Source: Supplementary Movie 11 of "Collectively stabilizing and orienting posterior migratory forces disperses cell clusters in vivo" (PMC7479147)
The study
The authors use two-photon live imaging of Drosophila embryos to ask how primordial germ cells (PGCs), which start as a tight cluster enclosed by the endoderm, come apart into single cells. They compare wild type with mutants lacking Tre1, a G-protein-coupled receptor already known to be needed for dispersal.

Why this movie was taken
Single cells are hard to follow in a crowded cluster, so small numbers of PGCs were transplanted into early embryos that have no PGCs of their own. This is one tre1 mutant PGC inside the endoderm, before the endoderm's epithelial-to-mesenchymal transition. It is a crop of a larger movie, shown as maximum intensity projections. The cell expresses lifeact-tdTomato (F-actin) and myosin II regulatory light chain-3xGFP; the single pseudocoloured channel, dark red to bright yellow with rising intensity, appears to be myosin II. The cyan line is the cell's trajectory. Parts of other objects at the frame edges are not identified. 25 frames, printed clock 0 to 24 min, about 1 min apart; no scale bar in the frames seen.

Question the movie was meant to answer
How does this cell behave over time, and where is myosin II within it?

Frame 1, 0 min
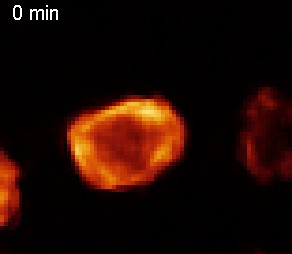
The cell is a primordial germ cell lodged in the endoderm, the epithelial pocket that encloses germ cells before they migrate out. Its motor is the actomyosin cortex, where myosin II minifilaments pull on F-actin beneath the membrane. When that pull is even, it tenses and rounds the cell. When it is concentrated at one pole, it can drive cortex forward-to-back flow and push cytoplasm to the opposite side, so the cell gains a front and a rear. In earlier work, the receptor Tre1 was needed for germ cells to disperse and was linked to polarising them. This cell lacks Tre1 and sits apart from a crowded cluster, so the movie can ask whether it can still build a myosin-rich pole, hold it in one place and move persistently.

At the start, myosin II lines the whole cortex and is lower in the interior, part of which is probably nucleus. The cortex is uneven, with patches enriched on several separate sides, including two nearly opposite each other, so no single rear stands out. The cell is compact and slightly angular, with no obvious protrusion. One frame cannot tell an unpolarised cell from one changing direction, and no track has yet accumulated.

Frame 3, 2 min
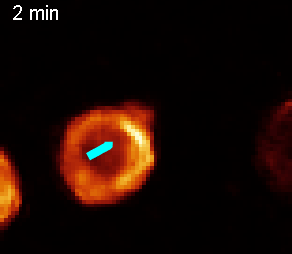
The germ cell has broken its symmetry despite lacking Tre1. Myosin II has gathered from several cortical patches into one broad arc on the side facing away from the brighter neighbour, while the patch on the opposite side has faded. Polarisation appears to lead movement: by 1 min the arc is already strongest but the cell has hardly shifted, and in the next minute the body moves roughly a fifth of its diameter away from the arc, as the track shows. The arc is therefore at the rear. The brighter neighbour shifts much less and the dimmer object on the other side moves the opposite way, which argues against simple tissue drift.

The cell also becomes rounder, consistent with rising cortical tension. Contraction at the rear probably draws cortex backward and pushes cytoplasm toward the weaker front, though flow itself is not resolved. A small myosin-poor bulge lies outside the arc, perhaps a bleb or a trailing piece of membrane; projection leaves this uncertain. Whether this rear persists is still open.

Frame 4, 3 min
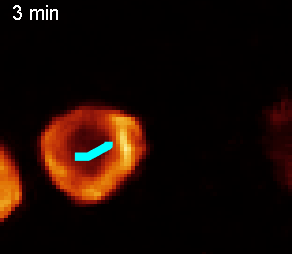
The germ cell keeps its rear and goes on moving away from it, so the polarity set up without Tre1 has lasted at least another minute. The strongest myosin II is still opposite the direction of travel, and the track lengthens by about an eighth of a cell diameter toward the brighter neighbour, which stays put. The front edge advances more than the rear edge retracts, so the cell lengthens slightly, as expected if rear contraction pushes cytoplasm into a more yielding front.

The polarity is not clean, however. The rear arc is dimmer at its peak and has straightened into a band set inside the cell outline, with weaker signal beyond it. The rear membrane may bulge past a contracting cortex, or the projection may be showing a tilted part of the surface. Myosin also strengthens along one flank and beside the front, while the opposite flank fades. This could be cortex redistributing or new local assembly, and may foreshadow a turn.

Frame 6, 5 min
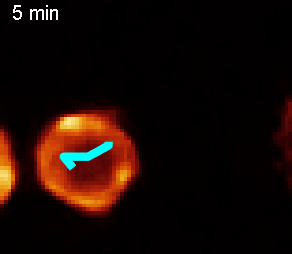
The germ cell has given up its first rear and built a new one, and its direction has changed with it. It kept moving toward the brighter neighbour until 4 min, but by then the rear myosin band had thinned and dimmed until it was no stronger than the enriched flank. By 5 min myosin II has concentrated in a bright patch on the other flank, about a quarter-turn from the old rear, and the track has doubled back sharply, away from that patch. This mutant can therefore polarise without Tre1, but its first rear lasted only a few minutes.

The new patch probably assembled locally, since its site was only slightly enriched at 4 min, though cortical flow cannot be excluded at this frame rate. Whether it preceded the turn is also unresolved. The flank enriched at 3 min now lies toward the new front, so it did not foreshadow the new rear. Myosin remaining there, plus a small spot beside it, suggests weakly focused contractility. The narrow gap to the neighbour leaves an obstacle possible.

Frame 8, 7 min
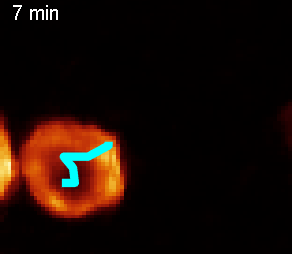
The germ cell keeps a rear, but cannot hold it in one place. By 6 min the myosin II maximum has left its 5 min site for an adjacent corner of the cortex, and by 7 min it has spread into a band along the side facing away from the brighter neighbour, back where its first rear lay. The path follows: the cell first continues away from the former patch, then turns toward the neighbour, roughly opposite the new band. It has nearly restored its original axis, and the flattened, myosin-rich rear fits local contraction.

The stepwise shift could reflect cortical flow, or loss of myosin at one site and assembly at the next. Whole-cell rotation seems less likely, because a smaller patch on the neighbour-facing flank appears to shift the opposite way, if it is the same patch. That second patch shows contractility is still not confined to one pole. The gap to the neighbour has now closed, so the two cells abut, at least in projection. The earlier turn was therefore probably not forced by a fixed barrier, but from here the neighbour itself could affect the cell.

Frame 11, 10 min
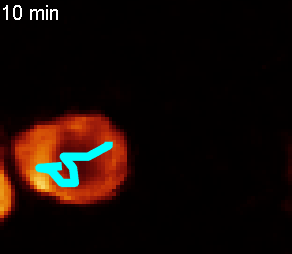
The germ cell has dismantled its rear and rebuilt one on almost the opposite side, reversing direction after pressing up against its neighbour. At 8 min it moves obliquely away from a broken myosin II arc along its far side and adjacent flank. By 9 min it has gone slightly further, still abutting the neighbour in projection, but myosin is scattered over several dimmer patches and no single rear dominates. By 10 min the far side has faded, a broad band with a bright focus occupies the neighbour-facing side, the track doubles back, and a gap between the cells begins to reopen. The cell also lengthens as its new front advances.

Loss of focus before the reversal fits competing contractile sites exchanging dominance. A fast cortical flow could look the same at one frame per minute: germ cells taken out of the embryo can circulate cortical actin and myosin with a period of about 86 s (PMC9473612). Small bulges at 8 and 9 min, gone by 10, may be blebs. Without Tre1, contractility seems intact but poorly anchored, though only a wild-type comparison can assign that defect.

The new rear forms on the side that met the neighbour, so repulsion after contact is a real alternative to a spontaneous switch. Shared drift is not a good explanation, because the neighbour hardly moves as the cell backs off.

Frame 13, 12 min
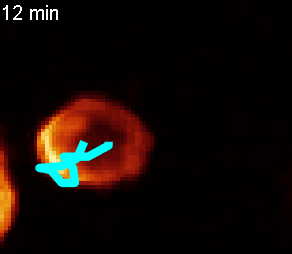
The germ cell has consolidated its newest rear instead of exchanging it again. Myosin II condenses from the broad, diffuse band at 10 min into a narrow, brighter cortical crescent facing the neighbour, while the far side dims. This is the clearest single pole so far, so a cell without Tre1 can still concentrate its contractility strongly.

Shape change comes in two steps. By 11 min the rear edge has pulled in more than the front has advanced, shortening the cell; by 12 min the rear barely retracts and the front extends. Rear contraction probably pushes cytoplasm into a more yielding front. A small bulge with its own myosin patch at the front flank at 11 min, largely gone by 12, may be a bleb regaining cortex.

The cell moves about a third of its diameter over the interval, then veers obliquely as myosin also marks the lateral flank behind it. The neighbour shifts much less, so tissue drift cannot explain most of this movement. Two minutes of focus do not yet show stable anchoring.

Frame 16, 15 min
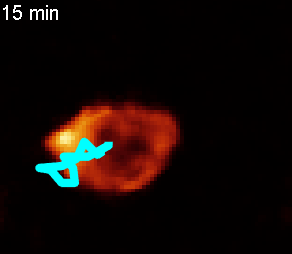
The germ cell keeps this rear for its longest stretch yet, but still does not lock it to one spot. At 13 and 14 min the myosin II crescent rolls onto the adjacent flank while its older end fades. By 15 min it has condensed into one compact, very bright focus at a tapered rear tip. A weaker patch persists on the opposite flank, so contractility is not fully confined.

The cell lengthens by roughly 15%, mostly in the last minute: the front pushes outward while the tip retracts little. Strong contraction probably narrows the rear and drives cytoplasm forward, leaving a tail-like end that may be held by adhesion, though that is a guess.

The neighbour withdraws the opposite way and leaves the crop, so continued contact is not needed to keep this pole. The elongation is the cell's own, but part of its advance may not be: in the wider field of the same recording, several other germ cells shift the same way over these minutes. The track has folded back almost to its starting point, so the cell has spent 15 minutes moving with little net displacement.

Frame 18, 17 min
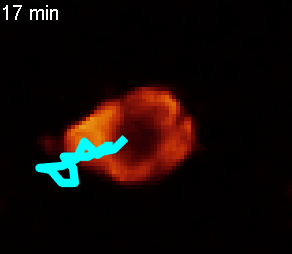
The germ cell pulls in its tail while keeping contractility at the rear, so this pole, formed around 10 min, has now lasted about seven minutes. At 16 min the tip sharpens with myosin II still concentrated at it, and the cell lengthens a little more as the front advances about a tenth of a diameter; the track shows little of this because it overlies older ground. By 17 min the bulk of the rear has drawn in, the bright focus has given way to a broader, dimmer wedge, and the cell moves obliquely forward, past the ground it had been retracing. The front advances less in this minute than the rear gains, so the extra length is lost again: contraction first stretches the cell, then brings the rear up.

A faint spot remains where the tip had been. It could be the far end of the tail, joined by a link too thin or dim to see clearly, or a fragment shed from it, so whether the tail has come free is unresolved. Either would fit a tip held by adhesion, though nothing here reports it.

The front is now notched, with myosin-lined lobes on either side and a brighter arc on one. This may be a bleb rebuilding cortex beside older cortex, or a fold; either way, myosin is again less confined to the rear. Another turn cannot yet be inferred.

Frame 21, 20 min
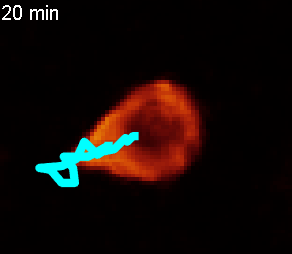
The germ cell keeps the same overall rear, now about ten minutes old, but its contractility is loosening and it gains little ground. A narrow tail carrying a myosin II spot projects from the rear at 18 min, so the isolated spot of a minute earlier was probably its far end, still joined to the cell. By 19 min that tail has shortened by about a quarter of a cell diameter, and myosin peaks along one rear flank while the other side of the rear swells. By 20 min the rear is a smooth cone with myosin along both sides, though the track hides part of the tip.

The front notch is gone by 18 min and the leading edge barely advances afterwards, so shortening mainly reflects tail retraction. At 20 min the brightest front cortex carries roughly four-fifths as much myosin as the cone. Tension there probably opposes rear contraction, which would explain a track that advances only about a tenth of a diameter.

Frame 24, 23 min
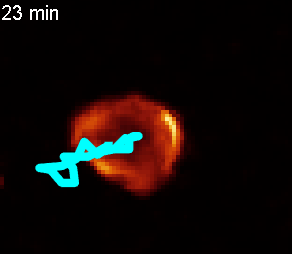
The germ cell has lost the rear it held for about ten minutes and built a new one at its former front, reversing again. At 21 min the old cone shortens and rounds, with myosin II divided between both rear flanks and the front. A dim-rimmed bulge beyond the front myosin arc, gone by 22 min, was probably a bleb that regained cortex and retracted.

By 22 min the cell is nearly round, myosin is spread around much of the cortex, and the track already bends back obliquely. By 23 min myosin has condensed into a thin, very bright crescent on the former front, which retracts as the opposite side advances. Contractility seems to spread first and focus afterwards, which fits competition between sites, though one frame per minute cannot exclude myosin flowing around the cortex. Two patches still mark the old rear.

The nearest labelled germ cell is most of a diameter away, so contact with one is not needed for this turn, though unlabelled endoderm could contribute. In the wider field of this recording, one other germ cell shifts back by a similar amount while others do not, so local tissue movement may add to the displacement. The rebuilt myosin pole is the firmer sign of reversal. Without Tre1, the cell polarises strongly, but its rear can still switch ends.

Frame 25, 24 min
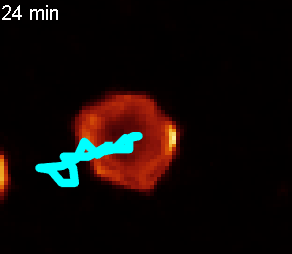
The germ cell sharpens the rear it has just rebuilt, but barely moves. Myosin II condenses from the thin crescent into a compact, still very bright focus near one end of it, while the rest of the crescent and the two patches marking the old rear dim. That fits the new pole winning the competition, perhaps by cortical flow into the focus or by disassembly elsewhere.

The cortex beside the focus flattens and pulls inward, but the opposite side retracts slightly rather than advancing. The cell therefore becomes more compact, and its track does not visibly extend. The remaining myosin around the cortex probably resists a forward push. A labelled object, perhaps the earlier neighbour, re-enters on the new front's side without contact.

Over 24 minutes the track spans only about one cell diameter. Without Tre1, this cell contracts and polarises strongly, yet repeatedly relocates its rear, so motility yields little dispersal. One cell without its wild-type comparison cannot assign that to Tre1 loss.

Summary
Myosin II pulls on cortical F-actin. When that pull concentrates at one pole, the pole becomes the rear, and contraction there probably drives cytoplasm toward the weaker opposite cortex. This tre1 mutant germ cell began with several competing patches (0 min), formed one rear by 2 min and moved away from it. That rear faded by 4 min. At 5 min the myosin maximum sat on a flank, and by 7 to 8 min it was back on the first rear's side; the path turned with it and brought the cell against its neighbour. Myosin scattered at 9 min, then gathered on the neighbour-facing side at 10 min, reversing the cell. This rear lasted about ten minutes: it sharpened to a crescent at 12 min, formed a tapered tail at 15 to 19 min, and loosened by 20 min. At 22 min the cell was nearly round with dispersed myosin; by 23 min the former front had become the rear, focused further at 24 min. The track spans about one cell diameter, yet the cell body ends almost where it began.

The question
The cell moves, but it turns and reverses repeatedly and gains almost no net distance (tracks at 5, 12, 17 and 24 min). Myosin II lines the whole cortex and is usually strongest opposite the direction of travel (2, 12 and 23 min), but its maximum relocates: compare 5, 12 and 24 min. Secondary patches often persist, and at 9 and 22 min no single rear dominates. Polarity can therefore form without Tre1, though here it is not durably positioned. In the companion wild-type crop, also 24 min long, one germ cell travels about 1.5 diameters mostly in one direction, with a myosin-rich rear and trailing tail kept behind it. In the wider fields, six tracked wild-type cells end roughly 0.5 to 1.5 diameters from their start and four mutant cells roughly 0.2 to 0.65. The contrast fits a need for Tre1 in holding the rear in place, but the samples are small, wild-type cells also turn, and tissue drift is not removed. Other work likewise reports much turning and randomly placed rear proteins in tre1 mutant germ cells (PMC9473612). At about 1 min per frame, the order of myosin shift and turn is often unresolved.

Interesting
First, two of the reversals follow a dispersed-myosin state (9 and 22 min). Contractile sites may compete for myosin or its activator, with Tre1 perhaps normally biasing the winner; RhoGEF2, a Rho1 activator, is less polarised and randomly oriented without Tre1 (PMC9473612). I am moderately confident in the sequence, less so in the mechanism. Germ cells outside the embryo can also circulate cortical myosin with a period near 86 s (PMC9473612), too fast to follow here. Imaging every few seconds with a Rho1 activity sensor, plus local optogenetic Rho1 activation, could separate the two.

Second, the rear drew out a myosin-rich tail (15 to 19 min) before advance slowed. The wild-type cell trails one too, so the tail itself is not a mutant defect. It may be an adhesive hold on endoderm; the tail is clear, the adhesion a guess. Imaging E-cadherin and cutting the tail by laser should show enrichment there and forward recoil.

Third, the reversal at 10 min came after the cell had abutted its neighbour from 7 to 9 min, and the new rear formed on the contacted side, whereas the reversal at 22 to 23 min had no labelled cell nearby. Contact may redirect a poorly anchored rear without being required. Confidence is low: contact is judged in projection, and the endoderm, which might confine the cell, is unlabelled. Following isolated mutant cells and touching pairs with the endoderm membranes labelled would separate these.

